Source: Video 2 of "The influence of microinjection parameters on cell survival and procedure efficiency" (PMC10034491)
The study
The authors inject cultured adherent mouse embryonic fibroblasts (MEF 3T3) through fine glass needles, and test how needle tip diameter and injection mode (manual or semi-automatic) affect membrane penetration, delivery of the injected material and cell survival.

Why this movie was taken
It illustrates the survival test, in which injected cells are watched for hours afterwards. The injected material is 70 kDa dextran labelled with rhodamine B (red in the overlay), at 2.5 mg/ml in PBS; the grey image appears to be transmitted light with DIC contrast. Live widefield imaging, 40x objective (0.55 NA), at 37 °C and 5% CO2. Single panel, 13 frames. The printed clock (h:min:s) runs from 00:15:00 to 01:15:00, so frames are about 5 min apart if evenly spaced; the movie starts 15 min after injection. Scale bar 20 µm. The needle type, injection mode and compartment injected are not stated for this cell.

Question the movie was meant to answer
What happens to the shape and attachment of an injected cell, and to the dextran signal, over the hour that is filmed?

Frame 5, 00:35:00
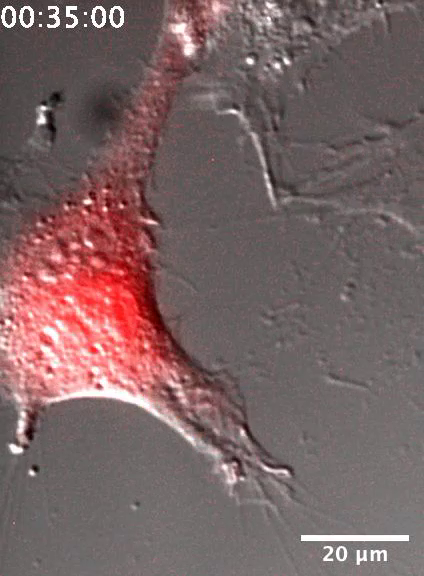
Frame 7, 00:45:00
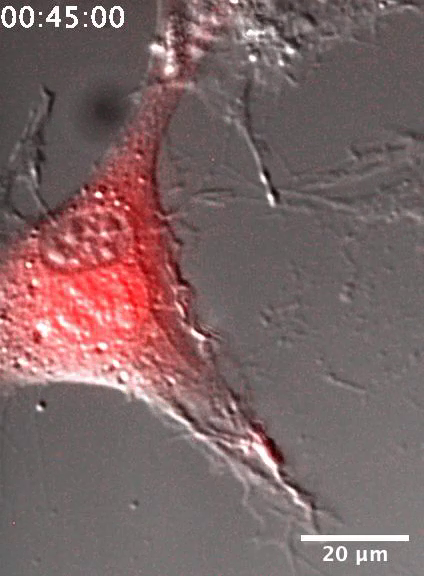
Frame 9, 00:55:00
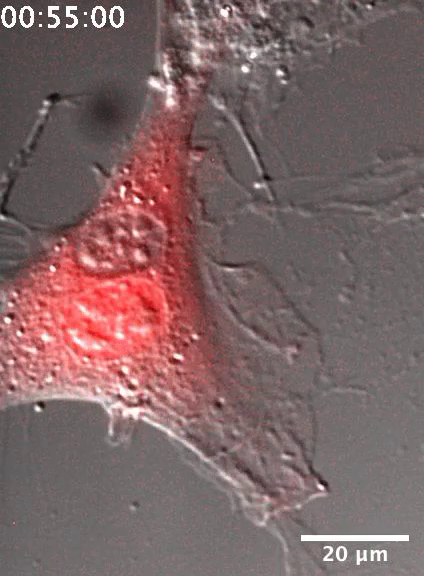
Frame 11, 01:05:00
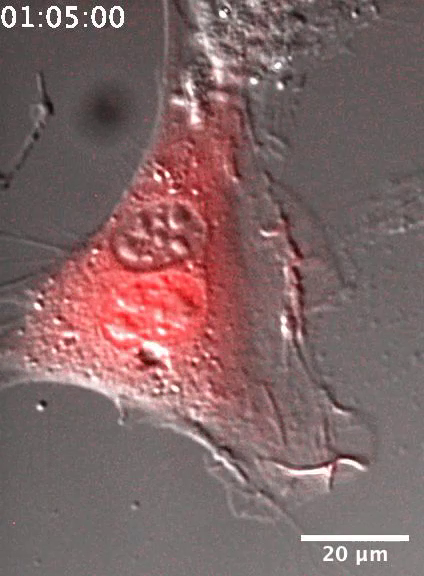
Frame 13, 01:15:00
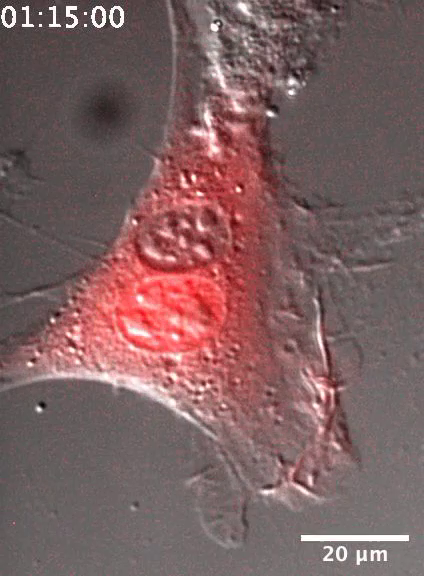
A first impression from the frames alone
Two neighbouring nuclei hold opposite dextran contents without visible exchange, which dates both envelopes. Seen: from frame 6 one nucleus is dimmer than the cytoplasm, and from frame 8 the other is clearly brighter. The contrast lasts to frame 13 through large shape changes. Known: 70 kDa dextran scarcely crosses pores and is excluded from nuclei rebuilt after mitosis. Inference: the loaded nucleus was probably injected directly and its puncture closed, and neither nucleus went through mitosis after loading. The dim nucleus is an internal control for envelope integrity in apparently the same cytoplasm, so the pair could report nuclear puncture repair separately from plasma membrane repair.

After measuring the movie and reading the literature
One nucleus dye-filled, its neighbour dye-poor
In one needle-injected mouse fibroblast that appears to have two nuclei, one nucleus stays brighter and the other dimmer than the nearby dye-filled cytoplasm for at least 25 minutes, most simply because the needle went into only one of them.

What could not be tested comes first. The injection and the following 15 minutes were not filmed, nothing marks membrane or envelope, the bright nucleus clips on the display, and there is one cell.

That cell starts as a bright rounded mass and flattens over an hour. As it thins, two nuclear outlines appear, one above the other, with opposite dye contents. In 6 of 6 frames from 50 to 75 min the upper nucleus is at 0.75-0.80 of the cytoplasm ring around it, the lower at 1.20-1.35 of its own ring (1.10-1.27 by a stricter pixel choice), and the lower is about twice as bright as the upper. Red steps down into the upper nucleus in nearly all sectors and up into the lower in 39 of 48. The observation is real, firmly from frame 8.

About half of the bright nucleus is at the top of the display range. Its contrast is a lower bound and a slow loss could be hidden; its darkest pixels do fall by about 12%, for which bleaching, thinning and leakage are all possible causes. 'No exchange' is supported only for the dim nucleus, whose ratio is flat.

The simplest explanation is the experiment itself. The paper draws its needle entering the nucleus, and its stills show filled nuclei immediately after injection and, in another cell, a dextran-poor nucleus in filled cytoplasm. Dextran of 70 kDa is used to show that an envelope is intact, because it stays out; large dextrans put into nuclei have been imaged there about 20 h later. One needle into one of two nuclei, with some dye reaching the cytoplasm, would give this movie.

Two closely apposed or bridged cells remain a serious rival. Frame 1 shows a sharp bright/dim border, and the cytoplasm beside the bright nucleus is 1.16-1.33 times that beside the dim one, although blur or thickness could do this. No border is visible later.

Two inferences fail. The contrast does not date both envelopes: a nucleus rebuilt after mitosis also excludes this dextran, and absence of mitosis within an hour is unsurprising. And closing of the puncture is not seen; the cell is only filmed afterwards.

The paper says only that the cell has spread and dextran is visible inside. Searches found no injected nucleus beside an uninjected sister, but nuclear puncture and repair are already studied with repair markers or import reporters. What is left is a neat single-cell illustration of a known principle.

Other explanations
1. Two overlapping, touching or bridge-connected cells, differently loaded (about 25%). For: frame 1 border, unequal cytoplasm rings, right-flank rise. Against: described as one cell, no border visible in f9-13. Even then injection into nucleus B is the likeliest reason B exceeds its own cytoplasm.
2. B is thick cytoplasm or a bleb (about 5%). For: in Fig 6 a bright oval beside a dim nucleus is an organelle-free bulge, and rounding probably contributes in f1-7. Against: in f9-13 B has an oval DIC outline with internal bodies and a red step there.
3. Display artefact (<3%). Clipping reduces B's contrast and cannot create it; D is barely clipped.
4. B ruptured during rounding and filled from the cytoplasm (about 5%). Equilibration would not readily put it above its ring, but widefield thickness prevents exclusion.
5. Active accumulation in B (<2%). The apparent rise in its sector ratio (+0.39 +/- 0.11 per h) is confounded by clipping, flattening and focus, and its darkest pixels fall rather than rise.

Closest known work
Nearest: PMC2694274 (opened, passages): 40, 146 and 500 kDa dextrans microinjected into nuclei of cultured cells and imaged there about 20 h later. Same: large dextran in needle-injected nuclei for hours. Differs: feline cells with and without virus, no binucleate pair, no repair question.
PMC11020410 (opened, passages): 70 kDa dextran exclusion as the control that HeLa nuclei are intact. Explains the dim nucleus; no injected sister.
PMC13366362 (opened, passages): mechanical puncture of plasma membrane and nuclear envelope with 70 kDa dextran delivery, repair factors followed at both. Already studies both repairs with proper markers; no hit for binucleate or multinucleate.
PMC9617480 (opened, passages): envelope rupture and repair in mouse embryonic fibroblasts by laser and microcapillary compression, with a nuclear import reporter. Same kind of cell, better assay; no hit for dextran or binucleate.
PMC10034491 (source, opened): nuclear filling visible in other cells, not discussed.
PMC11445188, PMC8657813: openings only.
Left as new: one cell in which a filled and a dextran-poor nucleus sit side by side, so one acts as reference for the other. Searches for this returned no match, within an index of titles and abstracts of open papers.

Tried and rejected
Treating f6-7 as part of the plateau: rejected, B has no resolved outline and D/ring is 0.93 at f6.
Measuring loss from B over time: rejected, about half its pixels clip; the sector ratio rises while the darkest pixels fall about 12%.
Left-flank profile as evidence for one cytoplasm: rejected on review, it runs outside the cell above the boundary.
Fig 6 lower right as a second bright/dim pair of nuclei: rejected, the bright oval is a smooth bulge in DIC.
mmc1 as a control: no fluorescence.
Dating by mitosis: rejected on logic.

